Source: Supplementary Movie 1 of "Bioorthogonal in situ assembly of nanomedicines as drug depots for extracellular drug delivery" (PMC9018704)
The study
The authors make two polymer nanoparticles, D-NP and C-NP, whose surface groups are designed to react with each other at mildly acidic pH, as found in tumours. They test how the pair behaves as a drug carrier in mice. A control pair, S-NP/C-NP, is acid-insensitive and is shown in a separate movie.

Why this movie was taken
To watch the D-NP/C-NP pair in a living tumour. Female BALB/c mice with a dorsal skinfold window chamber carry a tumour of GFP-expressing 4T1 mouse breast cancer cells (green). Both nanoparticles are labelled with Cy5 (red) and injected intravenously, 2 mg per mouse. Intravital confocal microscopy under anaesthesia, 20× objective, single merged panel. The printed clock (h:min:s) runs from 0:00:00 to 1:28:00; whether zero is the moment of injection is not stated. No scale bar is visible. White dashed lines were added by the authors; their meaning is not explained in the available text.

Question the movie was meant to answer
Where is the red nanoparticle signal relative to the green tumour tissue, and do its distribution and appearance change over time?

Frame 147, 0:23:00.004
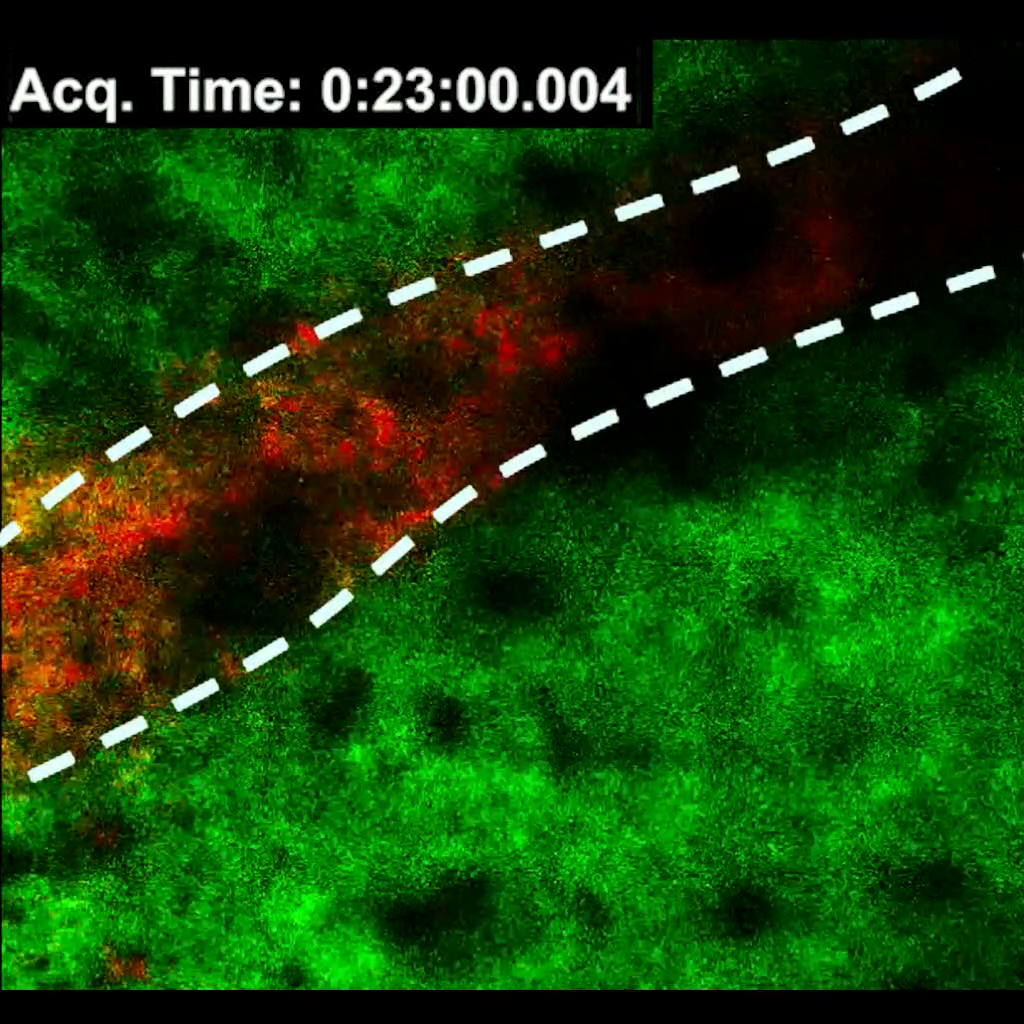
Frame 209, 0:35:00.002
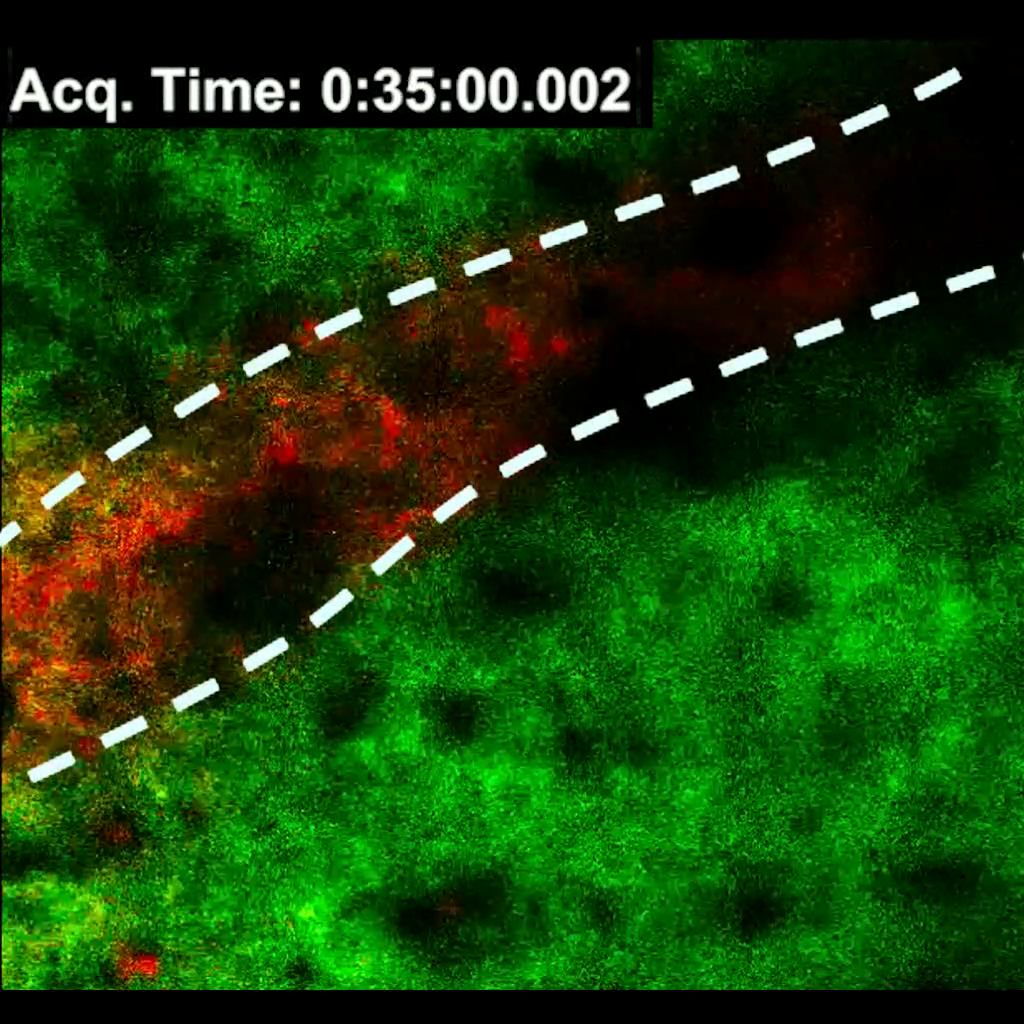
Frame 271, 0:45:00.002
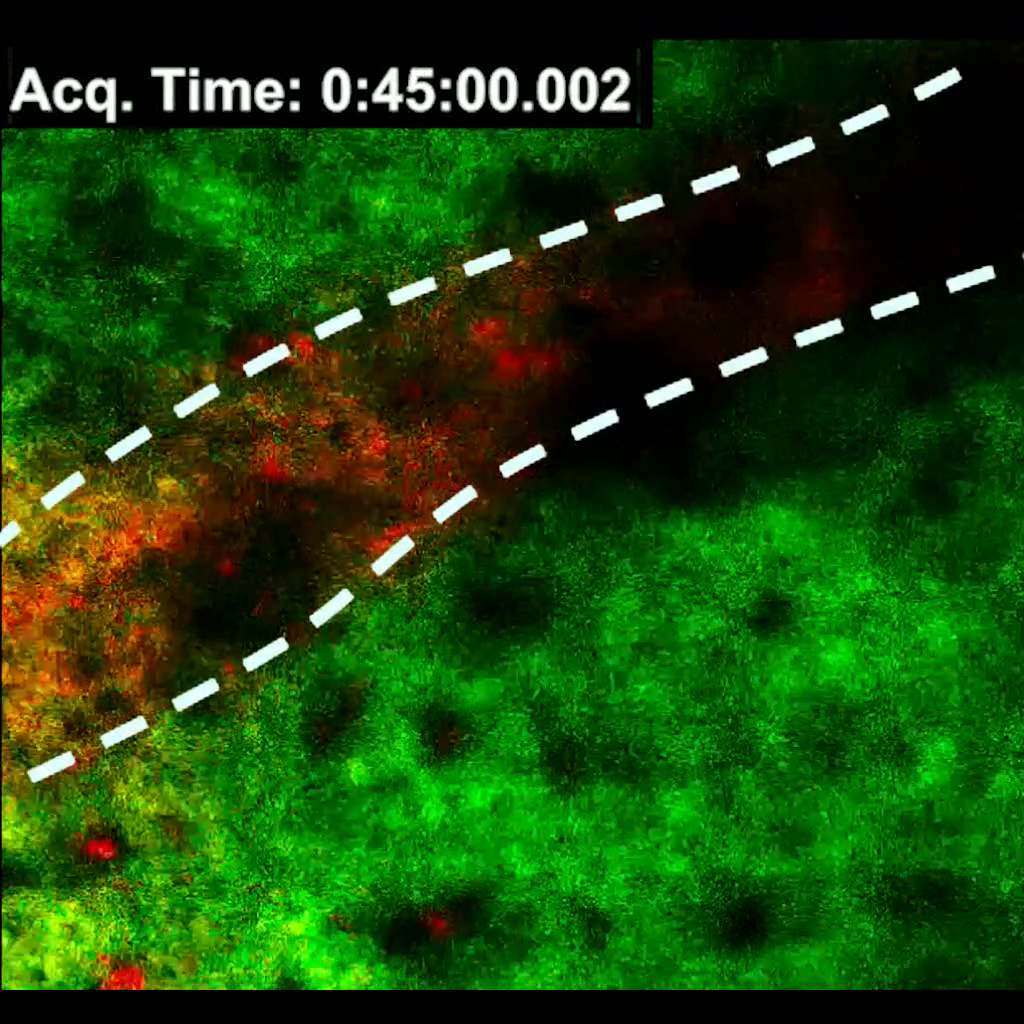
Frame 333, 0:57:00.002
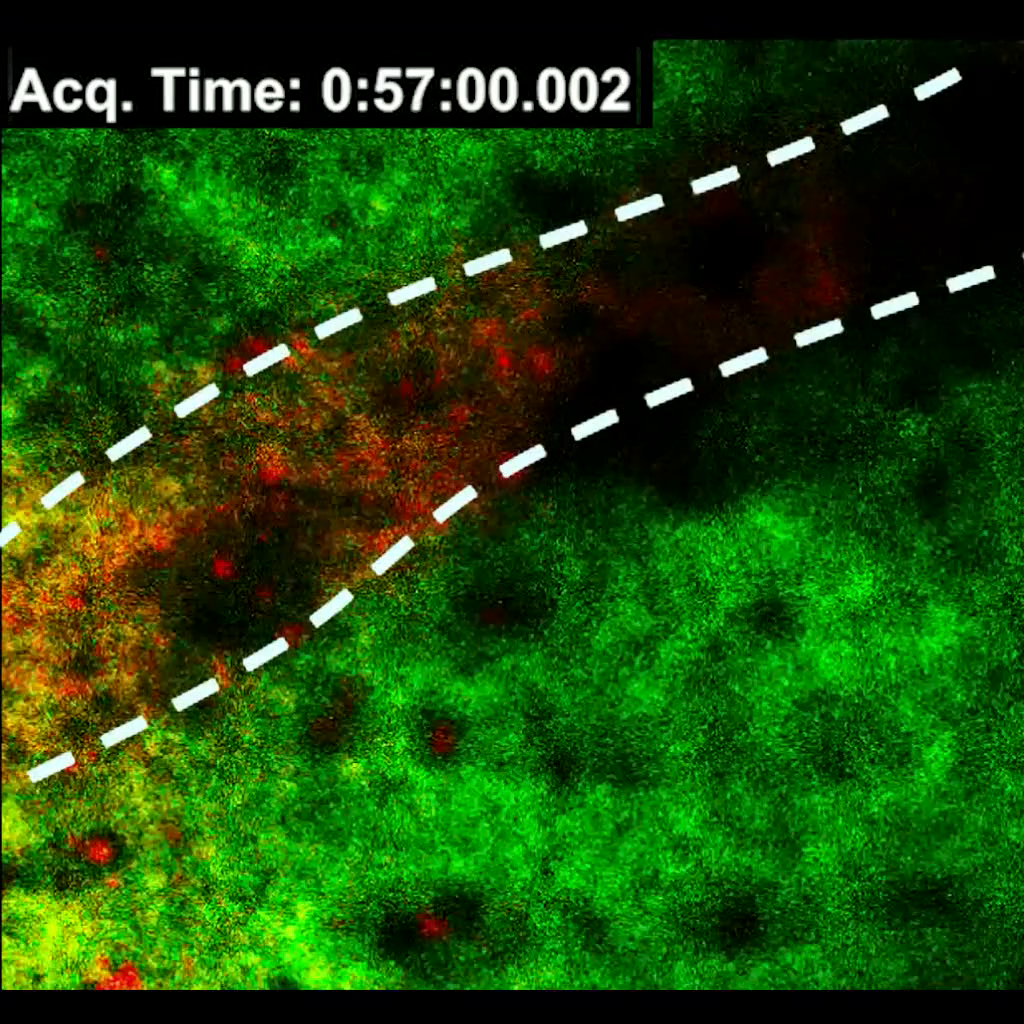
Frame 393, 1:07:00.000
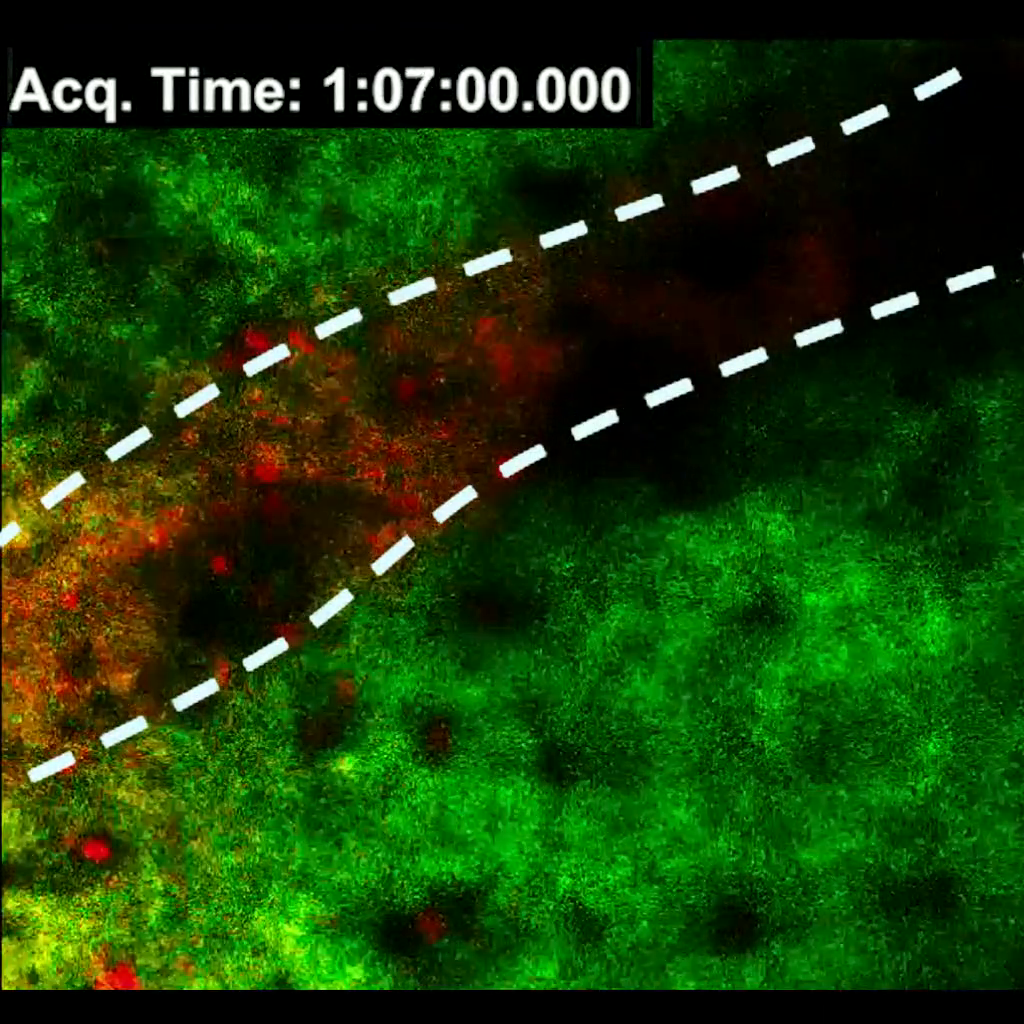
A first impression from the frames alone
Pocket filling order suggests a source at the field edge rather than the visible lower wall. The first pocket to show Cy5 (about 0:14) lies farthest below the wall, near the field edge. The one nearer the wall follows (about 0:18), then the larger deep pocket (about 0:35), then two pockets close to the lower wall but farther along (about 0:45), then one beyond the upper wall (about 0:51), then the one farther along the corridor (after 1:08). Pockets beyond that mostly stay dark. The order roughly follows distance from the corner below the bright end, not distance from the lower dashed line. Inference: particles may enter from a leaky vessel below or outside the field and pass along the tissue, so the drawn corridor may not be the main source. Detection limits and differing local GFP make the onsets approximate.

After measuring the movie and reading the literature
Tumour pockets fill left to right
In one movie of a mouse tumour, dark pockets gained nanoparticle signal roughly from left to right and not by distance from the outlined vessel, but tissue beside that vessel usually reddened first, so a second source at the picture's edge is possible and not shown.

What cannot be tested comes first. A source outside the picture needs a vessel label, a wider field or a depth series, and this movie has none. The one available test, for a second input along the bottom of the field, came out against it once local tumour brightness was included.

The reported order is real. After registering frames across two field jumps, pockets cross threshold at 13, 20, 35, 45-50, 51 and 63 min, close to the first reader's times. The first pocket was outside the picture before 0:12, so its start may be earlier.

Pocket order does not follow the lower wall. For the six pockets below it, correlation is -0.26 with wall distance and +0.83 with the corner. For 19 automatically found holes, of which 10 filled, wall distance gives 0.35, the corner 0.77 and the left end of the wall 0.85. But without the left-censored first pocket, seven pockets give 0.45 for the wall and 0.38 for the corner. The firm part is a left-to-right order; it cannot tell a corner source from the bright left corridor.

The diffuse tissue signal speaks for the corridor. With pockets masked, tissue nearest the wall reddened before the bottom in 14 of 14 columns at one threshold and 10 of 14 at another. The middle was later than both in only 8 and 9 of 14. With tumour brightness controlled, wall distance correlates 0.61-0.65 with onset. So the drawn corridor is a real source, contrary to the stronger form of the finding. What remains for a corner input is the early deep pocket and two separated red patches at 19-30 min, with a GFP-poor band between them that may hide a connection. I give it 0.45.

Passage along the tissue is not seen for 4 of 8 pockets. They brighten while their surroundings stay near baseline. The spots are about 10 um by an estimated scale, stay in place and brighten over tens of minutes. Whether they are phagocytes, perivascular deposits or assembled particles is untested.

The acid-insensitive control has one detached patch that also fills late, so late filling is not peculiar to the reacting pair. Order cannot be tested there.

The paper reports vessel confinement at 10 min, then penetration, and Fig. 3e shows stills without onset order. Uptake by perivascular host cells is known from PMC4711745, and patchy 4T1 leakage from PMC10674452. What is left is a measured filling order in one field of one animal: a modest caution against reading pocket filling from the drawn lines.

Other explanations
1. The left corridor alone supplies the diffuse signal (0.45). For: near-wall tissue first in 14/14 and 10/14 columns; left wall end predicts hole onset best (0.85); x+wall+GFP is the best tissue model. Against: A before B; separate bottom patch, though the gap there is GFP-poor.
2. Pockets fed from another depth, each on its own clock (0.4 for distant pockets, compatible with 1). For: 4 of 8 isolated in dark surrounds. Against as a full account: left-to-right order across 19 holes. No z-data.
3. In-situ assembly decides where spots form (0.25 for identity). For: compact spots seen in this pair. Against as cause of order: control also has one late detached patch; acidity not mapped.
4. Sensitivity, focus or display as main cause of the order (0.2). For: two field jumps with brightness change, dark right edge, clipped low red, onset depends on local GFP. Against: most onsets fall inside one continuous segment (0:12-1:07); half-maximum times for the six lower pockets still correlate 0.90 with corner distance.
5. GFP bleed-through (<0.05). Red-green correlation about 0.45 in right tumour, but red there stays near 5 of 255.

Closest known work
Nearest: PMC4711745 (opened, passages). Window-chamber intravital imaging; particles leave vessels (<1 h) for perivascular host cells (1-3 h), tumour cells take up less and later. Same: cell-sized sites gain label early. Differs: HT1080 xenograft, different particle, no filling order used to locate a source.
PMC10674452 (opened, passages): 4T1; local microleakages, deep macroleakages within 8-10 min, uptake by neutrophils and monocytes. Same: patchy leakage. Differs: vessels and leukocytes identified.
PMC9018704 (source, opened): vessel-to-tumour penetration only.
PMC10352264, PMC4927593: search openings only.
Left as new: the measured filling order of pockets in this one movie and its poor match to the drawn wall.

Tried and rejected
My first reading, a second input shown by two fronts, is weakened: the bottom term does not improve the tissue model once GFP is included, and the middle-later pattern holds in only 8 of 14 or 9 of 14 columns. Single point source by grid search: best position moved widely with threshold, so none is claimed. 'Wall distance is irrelevant': rejected; it holds for diffuse red above the upper wall (rho 0.73, n=83) and below it after controlling GFP (0.61-0.65). Exact onset for A: rejected, off-field before 0:12. Moving cells: tracked peaks stay within a few units; larger jumps near A and F are changes of peak or field edge. Dynamic-vent literature: the search returned volcano papers, so untested.

